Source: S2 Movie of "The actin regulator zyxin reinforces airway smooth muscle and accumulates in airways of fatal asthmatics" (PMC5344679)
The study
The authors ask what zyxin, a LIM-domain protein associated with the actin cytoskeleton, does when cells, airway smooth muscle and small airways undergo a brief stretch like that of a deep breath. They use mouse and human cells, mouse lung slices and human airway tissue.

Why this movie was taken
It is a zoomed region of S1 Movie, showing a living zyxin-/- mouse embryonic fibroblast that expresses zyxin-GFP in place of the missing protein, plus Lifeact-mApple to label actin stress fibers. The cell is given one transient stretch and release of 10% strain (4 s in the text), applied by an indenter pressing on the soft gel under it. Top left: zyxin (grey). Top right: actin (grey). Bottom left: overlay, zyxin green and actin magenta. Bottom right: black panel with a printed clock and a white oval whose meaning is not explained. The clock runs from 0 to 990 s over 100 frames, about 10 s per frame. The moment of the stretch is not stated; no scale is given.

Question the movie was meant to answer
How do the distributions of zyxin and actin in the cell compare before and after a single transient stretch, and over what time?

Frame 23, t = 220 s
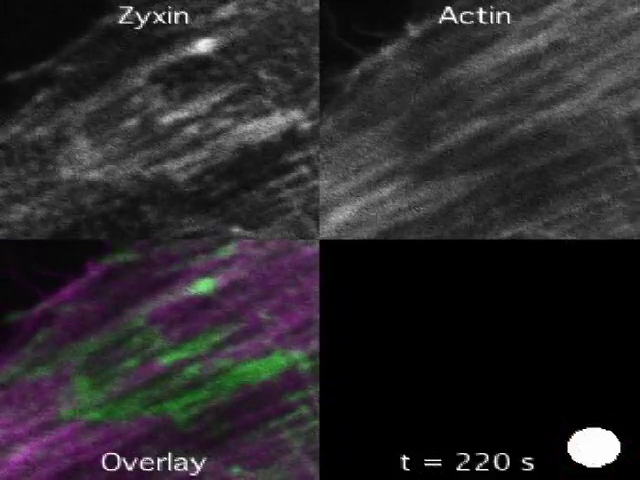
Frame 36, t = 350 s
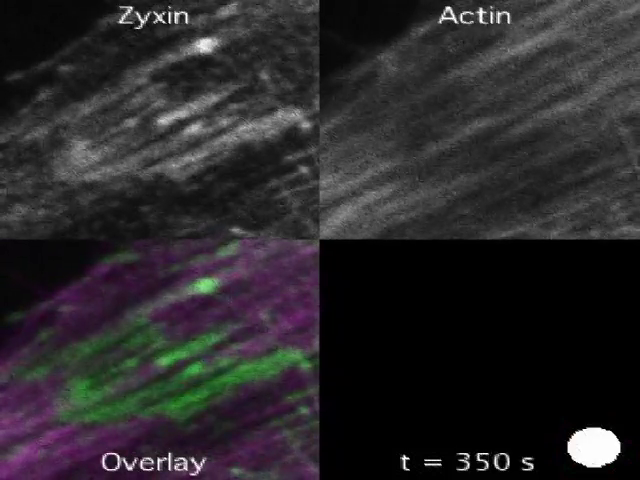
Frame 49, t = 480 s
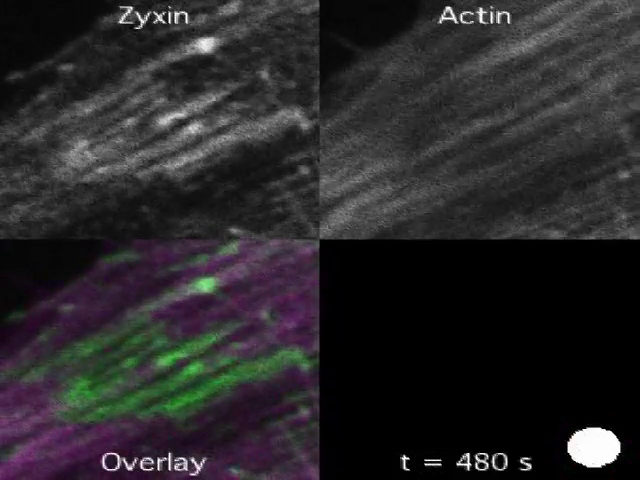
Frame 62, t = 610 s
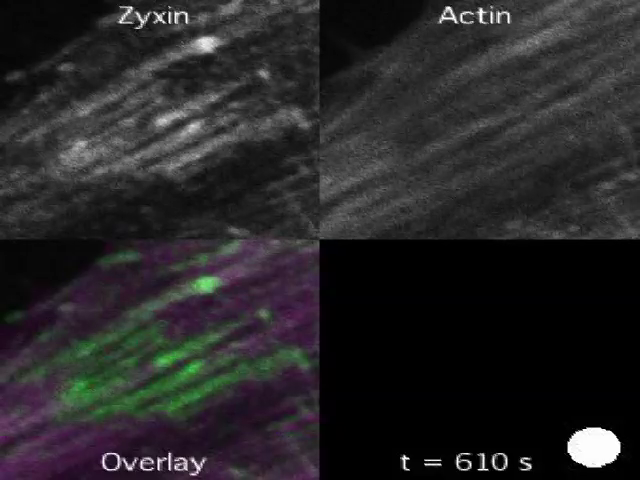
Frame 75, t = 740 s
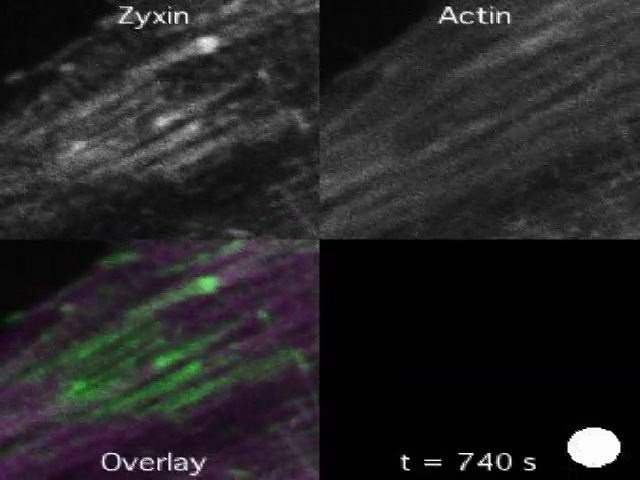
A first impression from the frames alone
A zyxin line crosses the stress fibers nearly at right angles and outlasts the fiber streaks it meets. Frames: a thin oblique zyxin line crosses the fiber axis near the far end of the zone, with short fiber-parallel streaks meeting it like rungs. It is clear from about 220 s and remains at 990 s when nearby streaks have faded; a much fainter line may already be there before the stretch. A faint transverse line is sometimes visible in actin near the same side. Known: zyxin strain sites normally follow the fiber axis, so a transverse line is unexpected. Inference: it could be a transverse arc or crosslinking cable joining neighbouring bundles, a row of dense bodies in register, or a cell edge or fold crossing here. If it couples bundles, it might set where the damaged zone stops.

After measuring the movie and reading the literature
Crosswise zyxin bars were there before stretching
In the one cell filmed, the crosswise zyxin line is real but it is one of about six short actin bars already present before the stretch, and it outlasts most of its neighbours because those are temporary marks left by the stretch.

Limits first: this is one cell. The second movie is the full field of the same cell, there is no unstretched control, and no marker tells which kind of actin bundle is seen.

A thin zyxin line does cross the stress fibres at the lower right of the zoomed field. It fits at 50-56 degrees in 10 of 10 epochs, against a fibre axis of 155-158 degrees, and lasts to 990 s.

Its history differs from the first account. Zyxin contrast along the line is 18.5 grey levels before the stretch and 18.6 at 190-280 s, with a small rise in a second measure (21.3 to 25.0). Before the stretch, zyxin alone does not prove it, because 28 of 211 control windows look as linear. Actin does: none of 248 windows matches it before the stretch, and none later. The line is therefore a pre-existing actin bundle.

The full field shows five or six such bars. Before the stretch, actin marks 6 of 6 (at most 3 of 100 random windows as strong); zyxin marks 5 of 6 less firmly (at most 11 of 100) and fails on one (25 of 100). Five of six cross the fibres steeply, one at 34 degrees. They lie inside an isolated cell, and the line drifts across its own axis, so a neighbour's edge or a fixed camera mark is unlikely. A dorsal fold is not excluded.

The bars are not inert. After the stretch actin contrast falls in 6 of 6 and zyxin rises in 5 of 6, the named line being flat in zyxin. Refocusing and choice by eye could contribute.

The nearby fibre-parallel streaks are transient in a box around the line: 3.1, 8.5, 3.8. This resembles the zyxin recruitment that the paper plots along single fibres. Yet immediately at the line the change is small, and it does not peak there, so neither the ladder picture nor the idea of bars as preferred damage sites is supported. Nor do bars stop the damage: actin loss ends before the bar in one row, continues to the field edge in others, and ends on the other side without a bar.

Crossing bundles are textbook structures; the nearest paper opened describes perpendicular dorsal fibres and arcs. The Results do not mention the bars. What remains is an ordinary, unreported detail of one cell, made noticeable when the surrounding zyxin pattern fades (inferred).

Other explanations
Stretch-made crosslinking cable: about 3%. Against: actin ridge before the stretch.
Bar that sets where damage stops: about 4%. For: an actin bar lies near the far end of the damaged zone. Against: along fibres actin post/pre is already 0.96 at u=70-90, before the bar near u=112, in one row; 0.66-0.73 at the field edge in others; the other end has no bar.
Dense bodies in register: about 5%. Against: continuous ridge in both channels over 40 px, in all zyxin and 9 of 10 actin epochs fully.
Fold or dorsal/nuclear surface ridge: about 8%. Not testable without membrane marker or z-stack; several thin bars at different tilts make it less likely.
Border of another cell: about 1%; S1 shows one isolated cell, bars well inside.
Camera or compression artefact: about 1%; seen in both channels and both movies, and it moves.

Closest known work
All opened papers were read by keyword passages.
Nearest: PMC3718327 (opened), review: dorsal stress fibres and transverse arcs lie perpendicular and interact. Same: crossing bundles. Differs: leading edge, no stretch, zyxin only in passing.
PMC7596055 (opened): fibre subtypes under cyclic stretch; fixed cells; zyxin left to future work.
PMC6281606 (opened): VASP enriched in dorsal fibres, myosin II in arcs and ventral fibres; no zyxin or stretch.
PMC3749209 (opened): zyxin at strain sites, cleared in under 10 min; matches the streaks.
PMC3711034 (opened): zyxin at mechanically damaged stress fibres; no hit for transverse, perpendicular or crossing.
PMC2917357 (opened): F-actin loss and recovery after 10% transient stretch; zyxin only discussed.
Left as new: only that such bars carry zyxin before and after one stretch in one fibroblast, with a possible rise of zyxin relative to actin. No claim of priority.

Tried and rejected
Bars as favoured junctions for damage: streak gain not concentrated at the line. Bar as damage boundary: no stop at the bar. Zyxin-only proof before the stretch: fails (28 of 211). Bleach correction with a local zyxin reference (42.3 to 24.9): rejected because whole-cell zyxin falls only 43.7 to 40.5; had it been used, the line would appear to gain about 40-50%, so a real gain is not excluded. Frames 8-9 not interpreted: registration reads 6.5 px during refocusing. Motion along the line is degenerate.

